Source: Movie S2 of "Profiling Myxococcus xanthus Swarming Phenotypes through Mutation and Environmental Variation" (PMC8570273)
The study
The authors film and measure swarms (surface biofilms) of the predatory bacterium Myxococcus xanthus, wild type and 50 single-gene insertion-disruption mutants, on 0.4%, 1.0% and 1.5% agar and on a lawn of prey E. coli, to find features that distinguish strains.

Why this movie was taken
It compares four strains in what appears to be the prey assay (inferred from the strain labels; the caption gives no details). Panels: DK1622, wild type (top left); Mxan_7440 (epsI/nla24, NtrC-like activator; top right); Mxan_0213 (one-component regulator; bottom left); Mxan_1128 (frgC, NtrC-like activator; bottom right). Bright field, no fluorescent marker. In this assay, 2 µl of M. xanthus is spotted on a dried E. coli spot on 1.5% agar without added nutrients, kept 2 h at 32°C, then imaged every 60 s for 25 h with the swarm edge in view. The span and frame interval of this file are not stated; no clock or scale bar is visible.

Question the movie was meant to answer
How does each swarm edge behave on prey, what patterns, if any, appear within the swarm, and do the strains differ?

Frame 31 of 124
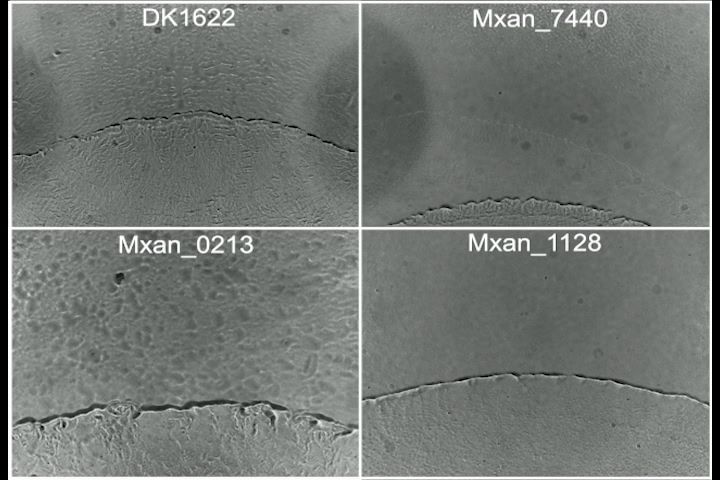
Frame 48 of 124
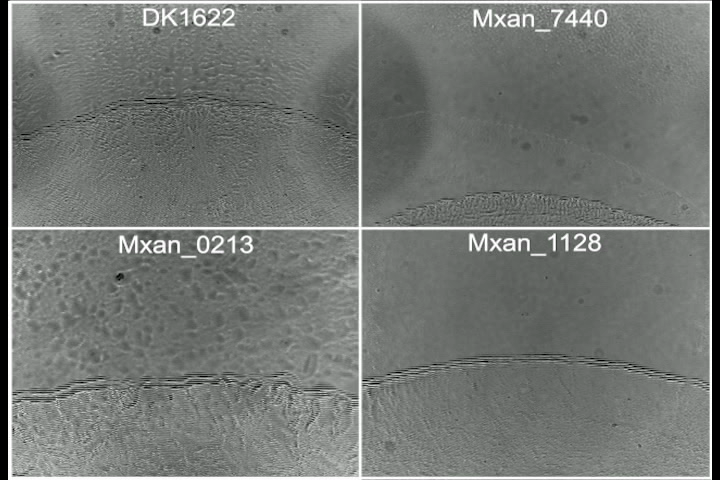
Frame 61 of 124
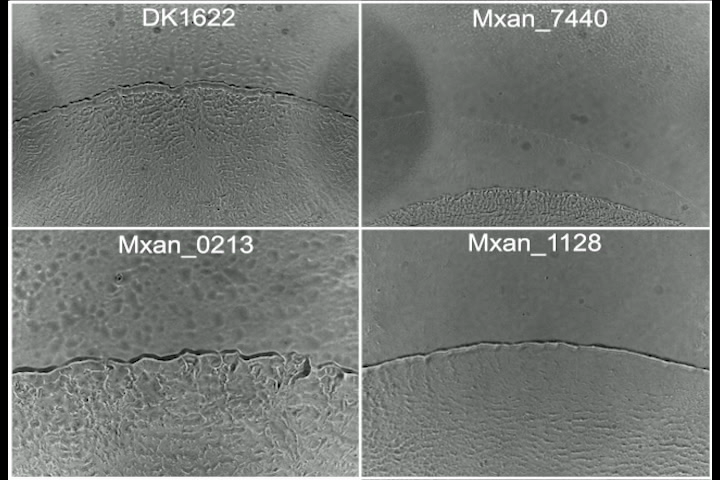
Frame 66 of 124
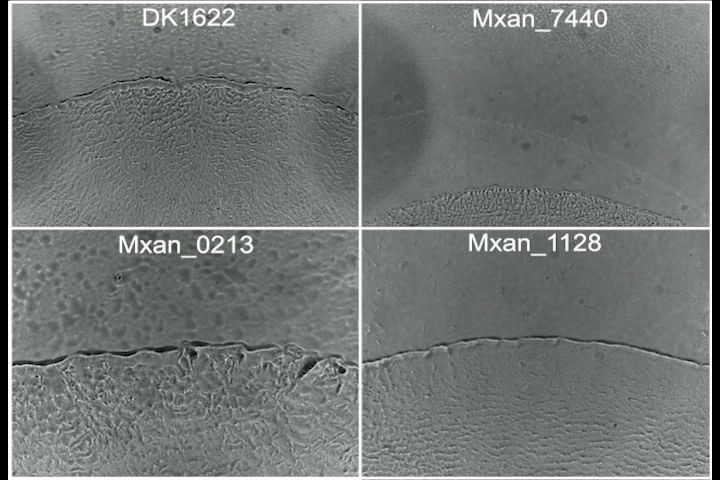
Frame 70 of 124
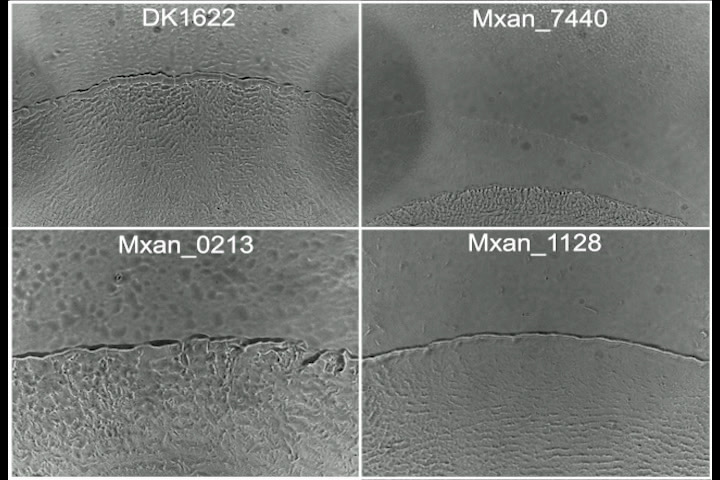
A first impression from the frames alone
Mxan_7440 lays down a standing radial pattern, at right angles to the bands of the other strains. Seen: the newly invaded ground has radial ribs behind a finely lobed rim, and later a net with small dark spots whose arrangement repeats from image to image, while other swarms redraw their interiors. Mxan_1128 bands run parallel to the front. Inference: each rib may be the track or seam between neighbouring outgrowing groups, a fossil record of growth at the rim rather than a moving wave. Loss of exopolysaccharide, established for epsI/nla24 mutants, could reduce the exchange of cells that erases such marks. The spots could be small aggregates or holes.

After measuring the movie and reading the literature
A non-rippling swarm freezes a radial texture
In the single field filmed, a mutant predatory swarm that spreads slowly forms short, mostly outward-pointing ridges a few images behind its edge and then keeps them and a scatter of dark dots in place for at least ten images, while three other strains redraw their interiors.

This is one field of one mutant, and its cause cannot be tested on these files: no labelled cells, complemented strain or replicate is available. What can be tested is whether the pattern stands still, and whether the rim lays it down.

A Myxococcus swarm eating E. coli normally churns: cells reverse in step and make travelling ripples. The file holds 29 distinct images padded by repeats; only those were used. Inside the Mxan_7440 (epsI/nla24) swarm, texture correlates 0.92 with the next image and 0.84 ten images later; the three other strains give 0.15-0.22 and 0.00-0.11. This holds in 8 of 8 windows of 7440 and in none of 96 windows of the others. Wild type falls to 0.00-0.28 by lag 10 on every surface in Movie S1. The pattern is not the lawn showing through. Dark spots recur in place (77% after five images, 16% by chance) and more than double in density. Small shifts, up to 0.6 px, occur in a few comparisons.

Orientation is radial but modest: positive in 8 of 8 windows, yet only 0.08-0.13 in two, and near or below zero close to the late rim. Of three other strains only Mxan_1128 is clearly parallel to its front; wild type is weakly so and Mxan_0213 slightly radial. "At right angles to the other strains" is too broad. Persistence is what singles out 7440.

The first reader's mechanism came out against. Seams fixed by rim lobes should be stable once the rim passes; instead stability climbs from 0.17 on arrival to 0.83 four images later, also at fixed distance behind the rim, though rim halo contributes early. Rim shape predicts the final texture in 0 of 20 images, and lobes are several times wider than the 5-6 px rib spacing. Lobes finer than the tracer resolves remain possible.

The likeliest explanation, inferred, is that this swarm lacks the traffic that redraws others. The authors report it alone of 50 mutants did not ripple. Slowness alone is insufficient, since other slow strains ripple; EPS loss alone may be too, since eps mutants still glide. Cells might still stream along fixed ribs.

The source paper, all six figures viewed, states the missing ripples but does not show the standing texture. No printed description turned up in the searches and passages read. Stillness in a poorly spreading swarm is unsurprising; the radial bias and setting delay are the modest new part. A one-minute-interval film with sparse labelled cells, plus non-motile DK11316 and complemented strains, would decide.

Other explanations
1. First reader's version: ribs are seams between rim lobes, fixed at the rim. The tests came out against it. Texture still changes for about 4 images after the rim passes. With a rim retraced by dynamic programming, rim shape fails to predict the final texture just inside it: 0 of 20 images beyond the 95% displaced null (r -0.15 to +0.10; t7 sits at the edge). Lobes are about 16-54 px apart in that trace, or 11-20 px in the noisier earlier one, against 5-6 px for ribs. The tracer is smoothed, so lobes finer than it resolves are not excluded. Probability 0.08.

2. Fixed ribs are lanes through which cells still travel. Not excluded; cells are unresolved. Stable trail networks are known for M. xanthus under coverslips (PMC4881031), but with EPS. Probability 0.18.

3. Growth-driven buckling or alignment of a nearly immobile sheet. Untested; compatible with, and counted within, the best explanation.

4. Lawn texture, dust or optics. Rejected. Probability 0.02.

5. Repeated frames or compression. Rejected: only distinct images used, and other panels of the same frames decorrelate. Probability 0.02.

6. Focus change alone. The rim changes contrast between early and late images, so the early rise in stability, contrast or late spots could be affected; it cannot create matched positions. Probability 0.05 as main cause of the setting delay.

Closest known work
Nearest, opened: PMC8570273 (source). Same movie and strain; reports missing ripples and slow expansion. Left as new: the lifetime measurement, radial bias, setting delay and fixed spots, in one swarm.
PMC3459850 (opened, passages): predatory ripples as travelling bands from synchronised reversals, with a 70 um wavelength quoted from earlier work. Explains why other interiors redraw; no standing radial pattern in passages read.
PMC4881031 (opened, passages): lasting furrow/matrix trail networks guide M. xanthus cells. Same idea of a lasting mark; differs in coverslip interface, EPS present, no prey.
PMC7484181 (opened, passages): eps mutants have reduced expansion and shorter flares but keep gliding; no standing interior pattern on prey in passages read.
PMC4877007 (opened, passages): EpsI/Nla24 is essential for EPS synthesis; no swarm-pattern movie in passages read.
PMC8460266 (opened, passages): A-motility drives invasion of E. coli colonies; A+S- cells still invade.
PMC10495355 (opened, passages): swarms follow trails left by scouts at the predation front; cell scale.
PMC11754464 and PMC11752065: seen in search, not opened.

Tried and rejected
Raw frame-to-frame comparison was dropped because most frames are duplicates. Front tracking for WT, 1128 and 0213 in a check locked onto the label text and is not used; a check repeats it with seeded tracking (last fronts clipped at row 28). A check failed with a type error, a check with an import error. Rim-notch matching in a check had failed traces at four of nine times, and the lobe counts of a check at t10-12 have a large rim rms suggesting contamination; a check redoes the test. Idea rejected: ribs as copies of rim lobes. No micrometre scale is used because none is given in the movie.

